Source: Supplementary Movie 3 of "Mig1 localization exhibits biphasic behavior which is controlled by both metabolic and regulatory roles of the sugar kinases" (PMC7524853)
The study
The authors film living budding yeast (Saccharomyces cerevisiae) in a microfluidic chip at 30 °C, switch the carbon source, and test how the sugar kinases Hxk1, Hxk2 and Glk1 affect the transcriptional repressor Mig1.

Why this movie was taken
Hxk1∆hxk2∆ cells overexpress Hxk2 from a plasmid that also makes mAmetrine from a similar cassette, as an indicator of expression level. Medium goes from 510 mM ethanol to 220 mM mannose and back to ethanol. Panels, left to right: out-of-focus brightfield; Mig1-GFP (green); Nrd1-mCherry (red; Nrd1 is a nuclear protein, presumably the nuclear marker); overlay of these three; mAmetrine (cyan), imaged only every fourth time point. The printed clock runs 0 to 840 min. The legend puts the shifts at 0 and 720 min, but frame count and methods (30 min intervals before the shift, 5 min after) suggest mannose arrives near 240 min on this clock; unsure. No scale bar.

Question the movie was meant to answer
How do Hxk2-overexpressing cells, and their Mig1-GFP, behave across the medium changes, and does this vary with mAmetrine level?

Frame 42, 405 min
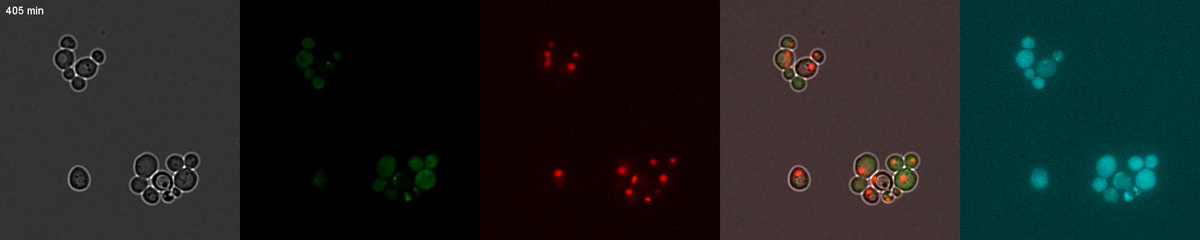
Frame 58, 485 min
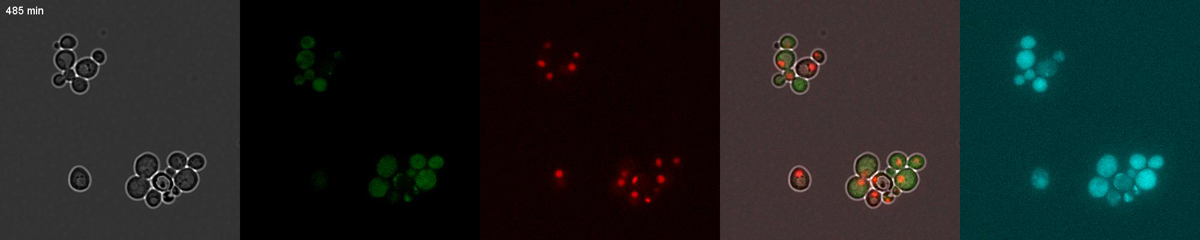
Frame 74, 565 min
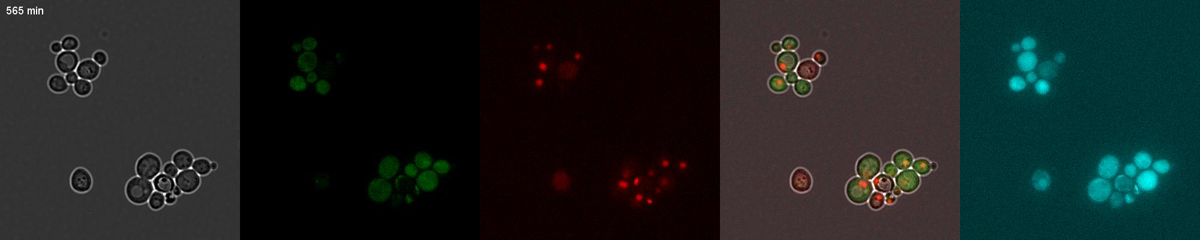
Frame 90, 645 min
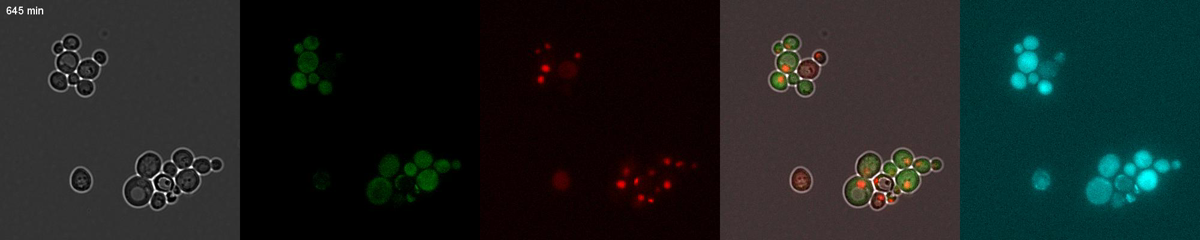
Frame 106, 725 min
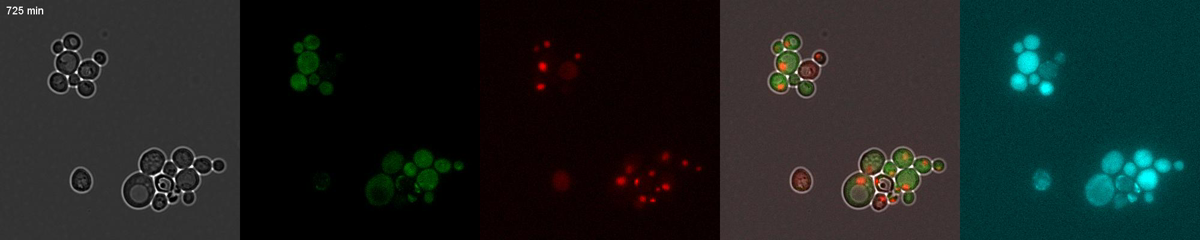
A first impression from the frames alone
One small cell makes two buds, sends its only clear nucleus into the second, and leaves itself and the first bud apparently without nuclei. The first bud appears at about 355 min, before the small cell's clear nucleus arrives from the left cell by 415 min, so it looks like a bud growing on a bud. A second bud starts near 445 min, and between 510 and 520 min the small cell's Nrd1 spot passes into that second bud, with none seen behind. The first bud never shows a clear Nrd1 spot up to 840 min. Normal budding yeast couples one bud to one nuclear division and delays exit if the nucleus is not delivered, so this sequence suggests polarity and budding restarting out of step with the nuclear cycle after the stall on ethanol. Nuclei out of focus or dim Nrd1 remain possible.

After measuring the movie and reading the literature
A bud sprouts buds, then loses its nucleus
In one chain of yeast cells moved from ethanol to mannose, a small bud grew a bud of its own, then took a nucleus from its mother and passed it whole into a second bud, so that it and its first bud showed no nucleus for the rest of the movie.

Budding yeast normally makes one bud per nuclear division and shares the nucleus between mother and bud. In one chain of Hxk2-overexpressing cells this order broke down after the change from ethanol to mannose.

What is seen. A small cell at the tip of a larger left cell sprouts a first bud at 345-350 min. Only at 410-415 min does the left cell's nucleus divide, half of it entering the small cell (Nrd1 13,462 to 8,882 against 985 to 5,439). A second bud starts at 440 min. At 515 min the nucleus is stretched across into it, and at 520 min it lies wholly inside. The small cell and first bud then stay at cytoplasmic Nrd1 level, though a dimmer nucleus nearby is easily found. The first bud stops growing near 480 min and its Mig1-GFP falls; its mAmetrine, however, keeps rising, which does not fit simple failure. Of 8 buds formed after mannose in this movie, 7 showed a nucleus and this one did not.

A correction. The small cell was not empty at first: a dim spot lasted until 290 min. It may be a lobe of the left cell's nucleus, later withdrawn; lopsided nuclei lodged in necks are plain in two other pairs. But no bridge is visible, Mig1 timing differed, and the signal balance is indecisive because of saturation.

Meaning. I favour an unseparated mother and bud whose growth restarted before the nuclear cycle. A hidden bud of the left cell is the main rival; the small cell neither widened nor brightened before the second bud came, which speaks against it. Connection, DNA content and cause are untested: there is no septin, membrane or histone marker.

Comparison. Neither other movie shows the full sequence. In wild type, 8 of 8 followed buds formed before about 650 min got nuclei, but at least four late buds stand without one after growth stops near 720 min, so a nucleus-free bud alone is not remarkable. The special part is the order and the whole transit. Movie 2 was not counted.

Context. The paper reports only partial inability to divide and death. Starved autophagy mutants with two buds are nearest, and methylglyoxal-blocked delivery with swollen vacuoles is a possible link. This is one real, undescribed example of a known kind of uncoupling in a sick strain; it needs z-stacks, a septin marker and counts before any general claim.

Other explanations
(a) Nuclei dim or out of focus. For: single plane, and Nrd1 varies between cells. Against: the transit is followed through the neck; the dim tb nucleus is detected; summed Nrd1 in b1 and B is at cytoplasm level. About 0.1.
(b) B was a separate daughter whose own nucleus was lost; M made a hidden bud behind B that took the nucleus and emerged as b2. For: B's early spot has its own Mig1 timing and no bridge; explains why M divides. Against, from a check: through frames 34, 40, 42, 44 B shows no growing outline (134, 139, 140, 138 px) and no added depth of signal (Mig1 24, 26, 26, 24; mAmetrine 68, 68, 65, 65), though a bud ready for a nucleus should add both; b2 starts as a tiny nub. About 0.17.
(c) b1 is regrowth of B's own tip with a waist, not a bud. Not separable in brightfield; part of the main explanation, but it would remove the 'two buds'.
(d) b1 belongs to neighbour R. Against: b1 grows from B's outline and is far brighter in Mig1-GFP (27-51) than R. About 0.03.
(e) b1 is just a slow bud that the movie ends too soon for. For: wild-type buds also stand without nuclei after about 720 min. Against: b1 had about 370 min in mannose before that, and the nucleus that entered B went elsewhere. About 0.05, if 'without nucleus' is read as final.
(f) Splice, drift or gain artefact: neighbours are steady in the same frames. Very unlikely.

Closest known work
Nearest opened: PMC3561091. Autophagy-deficient yeast after nitrogen starvation; fixed cells scored for arrest between nuclear division and cytokinesis, two nuclei in the mother, and two small buds with nuclei in the mother and at least one daughter. Same: starvation-stalled division, two buds, nuclear delivery out of step. Differs: nitrogen, no movie of one chain, no bud on a bud, no whole-nucleus transit. Left as new: the followed sequence with two empty compartments, once.
PMC7431575 (opened): methylglyoxal, a glycolytic by-product, swells the vacuole and keeps the nucleus from crossing the neck although the bud is large enough. Same: late delivery, large vacuole. Differs: added chemical, no rebudding.
PMC3582507 (opened by keyword): gps1-delta cells rebud inside the old neck. Mutant, different site.
Abstracts only: PMC3004881, PMC1459270, PMC4887205 (spindle position checkpoint); PMC8627559 (organelle order); PMC5349229 (glycolytic imbalance).

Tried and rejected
First watershed leaked, not used; the second leaks at some frames (M at 80; b1 at 46, 80, 100; B at 46, 80, 100), left out. Automatic count of nucleus-free cells in all three movies segmented only 3, 12 and 3 objects; not used, but its picture showed nucleus-free cells in wild type and led me to follow Movie 1. My spot numbers printed in a check had misplaced apertures (a cell with a plain nucleus read 4) and are discarded; Movie 1 counts are by eye. My earlier statement that all followed wild-type buds got nuclei is narrowed to those formed before about 650 min. An angular wild-type cell without a spot at the end had one at 725 min and looks dead. Lobe-retraction test by fixed apertures: indecisive. Idea that B was empty before 415 min: rejected. Literature searches without a match; PMC2958848 keyword read, no match.

